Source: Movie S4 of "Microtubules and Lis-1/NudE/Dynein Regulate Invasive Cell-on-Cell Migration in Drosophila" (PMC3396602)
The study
The authors film border cells, a group of about 8 cells that arises from the anterior follicular epithelium of the Drosophila egg chamber and moves between the giant germ-line nurse cells toward the oocyte. They test what the microtubule cytoskeleton does in this movement, using drugs and genetic changes.

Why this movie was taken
It is a comparison for the microtubule-drug movies. A cultured egg chamber at the early phase of migration (slboGal4, UAS-10×GFP/+) is treated with 1 µM cytochalasin D, an inhibitor of actin polymerization. Upper panel: projected GFP from all confocal sections (green; marks the border cells) over one central section of the membrane dye FM4-64 (red). Lower panel: the same GFP projection in white. The caption does not identify the other green cells at the left edge. Only the anterior part of the egg chamber is shown; anterior is left and the oocyte is off the image to the right. The printed clock is in minutes, 0.0 to 34.8, over 30 frames (about 1.2 min apart). No scale bar is given.

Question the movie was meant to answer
How do the position and shape of the border cell cluster behave over time when actin polymerization is inhibited?

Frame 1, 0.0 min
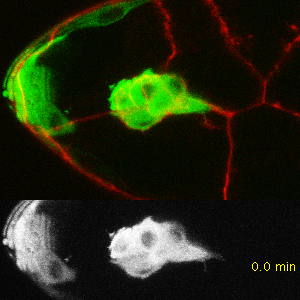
The border cell cluster has left the anterior follicular epithelium and sits wedged between nurse cells, polarised toward the oocyte. GFP driven by slboGal4 fills its closely packed cells, with nuclei showing as darker discs, and FM4-64 outlines the borders between them. A front cell extends a broad, tapering protrusion along the nurse cell–nurse cell interface toward a junction where several nurse cells meet, with a thin extension at its tip and a fine side branch. Behind the cluster, a single nurse cell interface runs back to the anterior end, so the cluster has fully detached. The GFP-positive cells there are probably anterior follicle cells that stayed in the epithelium.

In other work, border cells carry two non-motile polar cells, read oocyte-derived ligands through the receptors PVR and EGFR, and use Rac-driven actin assembly to build the leading protrusion. E-cadherin grips the nurse cells while myosin contracts the rear. Cytochalasin D caps growing filament ends, so this movie tests whether the protrusion, the cluster's shape and its advance need continuing actin polymerisation.

At clock zero the cluster still has the front–rear shape of a migrating group. How long the drug has been acting is not stated, and one frame cannot show whether the cluster is moving.

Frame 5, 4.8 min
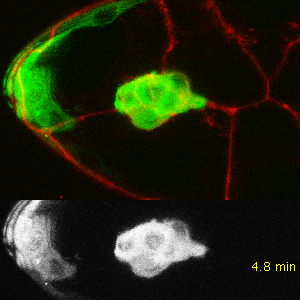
The front border cell is pulling in its protrusion, and no other cell has extended a replacement. The fine side branch is already fainter at 1.2 min while the thin tip extension is still bright. Between 1.2 and 2.4 min both are lost and the broad taper shortens in one step; what remains then hardly shortens further and narrows at its neck into a blunt knob. The gap from the tip to the nurse cell junction ahead is wider than at the start, while FM4-64 still marks a continuous interface there, so the nurse cells probably close together as the tip withdraws.

The small projections at the cluster's rear also disappear by 3.6 min, leaving a smoother edge. Losing projections at both ends fits cytochalasin D: filaments keep disassembling while capped ends add little new actin, and membrane tension or remaining myosin contraction probably draws the protrusion back. Border cell protrusions also retract normally within minutes, so this retraction alone is not proof.

The cluster body makes little headway, because most of its forward shift, about a quarter of a border cell diameter, is shared by the nurse cell junctions ahead. Its cells stay tightly attached to each other.

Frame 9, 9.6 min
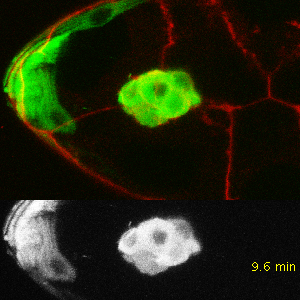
The front border cell finishes withdrawing its protrusion, and the cluster rounds up. The knob holds until about 6 min, then shrinks mostly between 6.0 and 8.4 min to a small stub that changes little by 9.6 min. No neighbouring border cell builds a new protrusion toward the oocyte. This lack of replacement fits a drug effect, since untreated clusters usually keep or extend new protrusions; with barbed ends capped, Rac signalling would probably have little new actin growth to drive.

The rear edge moves forward as the front withdraws, so the cluster becomes shorter and more compact. This is not rounding alone: the FM4-64 outlines of the cells inside the cluster also creep toward the oocyte, by roughly a sixth of a border cell diameter, while the nearest nurse cell junction does not move with them and the next one shares about half. The shortening protrusion may still grip the nurse cells and pull the body up to it, or residual myosin contraction may squeeze the rear. The cells still adhere as one group, showing that cohesion outlasts the protrusion.

At the rear flank, small GFP-filled flecks appear at 7.2 and 9.6 min beside a short FM4-64 spur. They may be scraps of border cell cytoplasm or fine fibres left behind. The shifting GFP pattern in the anterior follicle cells probably reflects focal drift.

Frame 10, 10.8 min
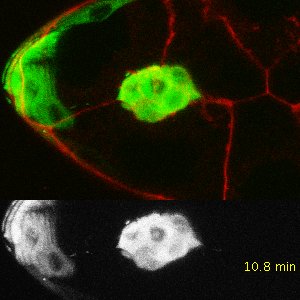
The border cell cluster stays where it is and builds no new protrusion. Its front tip and rear edge keep almost the same position along the egg chamber, and the sideways shift of the whole cluster is shared by the nurse cell junctions and the anterior end, so it is not migration.

The cluster changes only at its two ends. The blunt stub of the front cell tapers to a short point, and the rounded rear cell draws into a small corner, each where FM4-64 marks a nurse cell interface meeting the cluster. With actin assembly inhibited, these points are probably passive: cells still adhering to the nurse cells would be drawn into the wedge where two of them meet. A brief attempt at protrusion, or a slight focal change, could look similar over one interval, but the front point reaches no farther toward the oocyte.

The cells remain one tight group, again showing that cohesion persists without advance.

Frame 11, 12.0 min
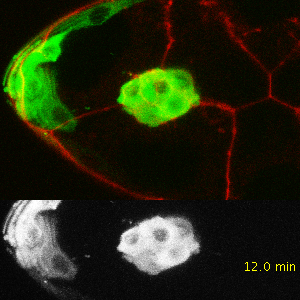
The front border cell loses the short point it had at 10.8 min, and its leading edge is again blunt with only small bumps. The point did not grow into a protrusion. Its loss within one interval fits either a brief, failed extension or a passive wedge that relaxed, so the earlier preference for a passive origin is less secure at the front. With cytochalasin D capping filament ends, either kind of projection would probably lack the new actin needed to lengthen and stabilise it.

The cluster makes no headway: the nurse cell junction ahead shifts away from the blunt front, while the rear corner stays nearly fixed relative to the anterior end. The border cells remain tightly packed, so they keep their adhesion without a sustained leading protrusion.

Among the anterior follicle cells, a bright cell with a clear nucleus abruptly becomes distinct. Border cell nuclei also sharpen, so a focal shift is more likely than rapid follicle cell movement.

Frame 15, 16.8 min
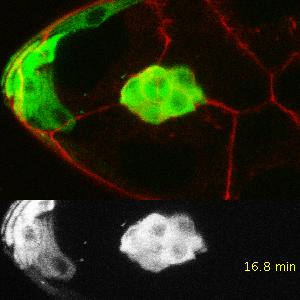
The front border cell rebuilds a small projection, but the cluster still does not migrate. Its blunt edge sharpens to a point by 13.2 min and lengthens mainly up to 15.6 min, ending as a short, notched stub along the nurse cell interface. The gap to the junction ahead narrows, so this is more than shared tissue drift. Lasting several frames, the stub suggests residual actin assembly through incomplete inhibition, although cortical pressure or passive wedging could also contribute. It remains far smaller than the original protrusion, so there is still no sustained, large replacement.

The rear corner rounds, shows a thin spike for a single frame at 14.4 min, and partly re-forms, with the rear edge advancing only slightly. GFP-filled flecks also lie just off the rear flank, beside a short FM4-64 spur, most clearly separated from the cluster at 14.4 min. They may be fragments or fine fibres of border cell left on the nurse cell surface; no whole cell leaves the group. The outline looks more lobed, yet the cells stay joined. FM4-64 shows a central round pair split by a straight border, probably the two polar cells; the projected GFP over them may come from border cells above or below.

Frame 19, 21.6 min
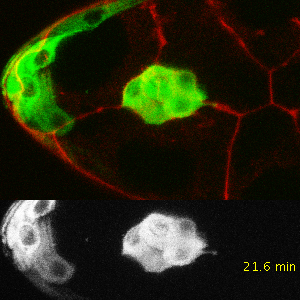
The front border cell sends out a thin, filopodium-like thread, but the cluster body does not follow it. The short stub narrows to a point by 18.0 min. A fine, slightly forked thread is out at 19.2 min, so most of its reach appears within one interval. At 20.4 min it looks like a short spike on a broader base, and by 21.6 min it is slender again, reaches only slightly farther and ends in a small bead on the FM4-64-marked nurse cell interface. Between 18.0 and 19.2 min its tip gains on the junction ahead, so shared tissue drift does not explain it; after that the tip and the junction move almost together.

This growth strengthens the case for residual activity at the front. Incomplete actin inhibition could leave a few filament bundles growing, or the membrane may be drawn out as a tether adhering to the nurse cells. Microtubules pushing a weakened cortex are another guess. GFP fills the cytoplasm and cannot distinguish these.

The thread has no broad, cytoplasm-filled base like the original protrusion. The rear's shift is small and largely shared with the anterior end, so the cluster remains cohesive and stalled.

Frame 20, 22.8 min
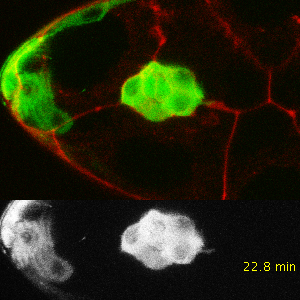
The front border cell keeps its thin thread, but the thread neither widens into a protrusion nor pulls the cluster forward. It still lies along the FM4-64-marked nurse cell interface. Its tip and the junction ahead shift together, leaving at most a slight gain, so the thread persists without growing. The end bead is less distinct. Either a few surviving actin bundles or a membrane tether held by the nurse cells could persist like this; without bulk actin assembly, cytoplasm probably cannot fill and broaden it.

The cluster body's small backward and sideways movement is largely shared by the nurse cell junctions and anterior end, so it remains stalled and cohesive. One side draws into a sharper corner where a nurse cell interface meets it, which fits passive wedging by adhesion.

A bright anterior follicle cell abruptly drops out while several nurse cell interfaces blur, supporting focal drift over cell movement.

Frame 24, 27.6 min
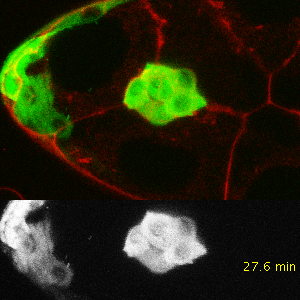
The front border cell loses its thin thread by 24.0 min and forms a short, broad cone instead, still without migrating. The cone is clearest at 25.2 min and then persists along the FM4-64-marked nurse cell interface. The thread could have collapsed as its last actin bundles disassembled, or snapped back as a membrane tether; with slices about 1.2 min apart, the frames cannot tell. Cytoplasm does fill the cone, so some residual actin assembly or contraction-driven pressure may shape it, but it does not lengthen steadily.

The cluster, its rear included, shifts forward only about an eighth of a border cell diameter. The nurse cell junction ahead moves away from it by more than that, whereas the next one toward the oocyte stays put. Part of this jump comes at 27.6 min, when FM4-64-bright bodies also appear suddenly inside an anterior nurse cell, so a focal change is likely and local nurse cell movement may add to it.

From 26.4 min, one flank also draws into a sharp corner. It lies slightly behind the nurse cell interface visible in this section, so passive wedging there is less certain than I suggested. The border cells remain joined.

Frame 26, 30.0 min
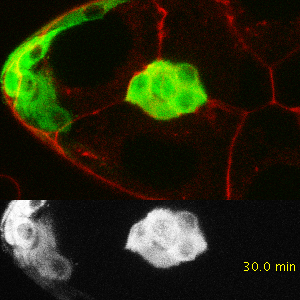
The border cell cluster smooths its outline and stays stalled, and even the front cell's short cone weakens. The cone is blunter by 28.8 min and remains a low, broad point at 30.0 min. Its tip and the nearest nurse cell junction both barely move, while the next junction shifts toward the oocyte, so the front gains no ground. As with the earlier stub and thread, the front cell starts a projection but cannot sustain it, as expected if cytochalasin D leaves too little actin assembly to support growth.

The sharp flank corner rounds off by 28.8 min, leaving a broad crest where the FM4-64-marked nurse cell interface meets the cluster. A short-lived cortical bulge or a focal change could explain the corner. The rear, in contrast, tapers to a cleaner point on its nurse cell interface, which fits adhesion holding it in the wedge; its shift matches the anterior end's, so it is not advancing.

The central, probably polar, pair stays enclosed by the joined border cells. A newly distinct anterior follicle cell nucleus again suggests focal drift.

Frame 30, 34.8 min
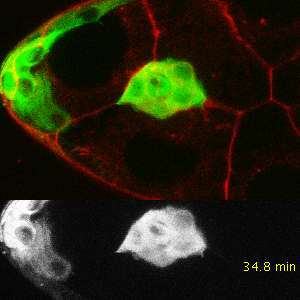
The rear border cell now draws out backward, away from the oocyte, while the cluster still makes no advance. Its corner lengthens over the interval along the FM4-64-marked nurse cell interface and tapers to a sharp point. The anterior follicle cell junction behind it stays nearly fixed and the cells in the cluster's middle shift back much less, so this is real elongation, of about a quarter of a border cell diameter. The lobed flank above it straightens as the cell stretches. My earlier picture of adhesion merely holding the rear in a wedge is therefore incomplete: tension along the interface may be pulling the cell out, contraction may be too weak to keep the rear rounded, or residual actin may be driving a misplaced projection. In the study's untreated movie (S2) a rear cell also stretches to a point and then retracts, so the stretch by itself need not be a drug effect.

The front cell stays blunt, with only a tiny spike by 34.8 min. The nearest nurse cell junction shifts toward it, so the narrowing gap is not cluster advance.

By the end of the movie, the cluster has lost its large leading protrusion and remains stalled but cohesive, consistent with migration needing actin assembly more than cohesion does. The untreated cluster in S2, by contrast, usually carries a large front protrusion and travels nearly one cluster length in a similar time.

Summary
Border cells normally migrate as a cohesive group: Rac-driven actin assembly builds a leading protrusion, E-cadherin grips the nurse cells, and myosin helps retract the rear. Cytochalasin D caps filament ends, limiting new assembly. At 0.0 min the detached cluster still had a broad protrusion toward the oocyte. The front cell shortened it abruptly between 1.2 and 2.4 min, to a knob by 4.8 min and a stub by 9.6 min, as the cluster became more compact. During this withdrawal the cluster body crept forward by less than half a border cell diameter, part of it shared with the nurse cell junctions ahead. It then stalled: from 9.6 to 34.8 min it gained nothing on those junctions. The front cell formed only weak projections: a notched stub by 16.8 min, a thin thread from 19.2 to 22.8 min, and a short cone clearest at 25.2 min. None became a sustained protrusion, probably because residual actin assembly was insufficient. From about 30 to 34.8 min, a rear cell drew out backward along a nurse cell interface. The border cells stayed joined throughout.

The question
With actin polymerisation inhibited, the cluster loses its large leading protrusion, becomes compact, creeps slightly and then stalls, while remaining cohesive. Protrusion loss shows between 0.0 and 9.6 min; the stall shows against the nurse cell junctions through 34.8 min. Over a similar time, the study's untreated cluster (S2) travels nearly one cluster length and usually keeps a large front protrusion, against less than a fifth of a cluster length here before tissue drift is removed. The nocodazole-treated cluster (S3) also loses its front protrusion and rounds up within about 10 min, yet keeps moving, so protrusion loss early in a movie need not bring a stall. Shape is not frozen: small front projections come and go, and the rear elongates late. Position and shape in this egg chamber are clear, but the cause is only partly established. There is one sample per movie, no washout, no actin marker and no stated drug-exposure time, and poor culture health could contribute.

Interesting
1. The rear cell elongates backward at 30.0–34.8 min. A rear cell in the untreated movie also stretches to a point and then retracts, so the stretch may be normal; whether it would have failed to retract under the drug is unknown, because the movie ends. The elongation is fairly certain, its cause is not. Longer recording, laser cutting of the interface, and live myosin and F-actin reporters could distinguish interface tension, weak rear contraction and misplaced protrusion.

2. The front cell keeps making small projections toward the oocyte, including a thread at 19.2–22.8 min. Guidance polarity may persist without enough actin to build a large protrusion. The projections are clear; persistent guidance is moderately likely, though wedging could mimic it. A Rac activity sensor, actin and microtubule markers, and a drug dose series would test it.

3. Cytoplasmic FM4-64 signal in parts of the nurse cells rises gradually, roughly doubling by the end, while their nuclei stay dark. Dye uptake by endocytosis may continue despite the drug, and the untreated movie shows a similar rise. Confidence is moderate for the rise and low for its cause; the bright bodies that appear suddenly at 27.6 min probably came into focus. Full FM4-64 stacks and temperature-sensitive shibire could test this.

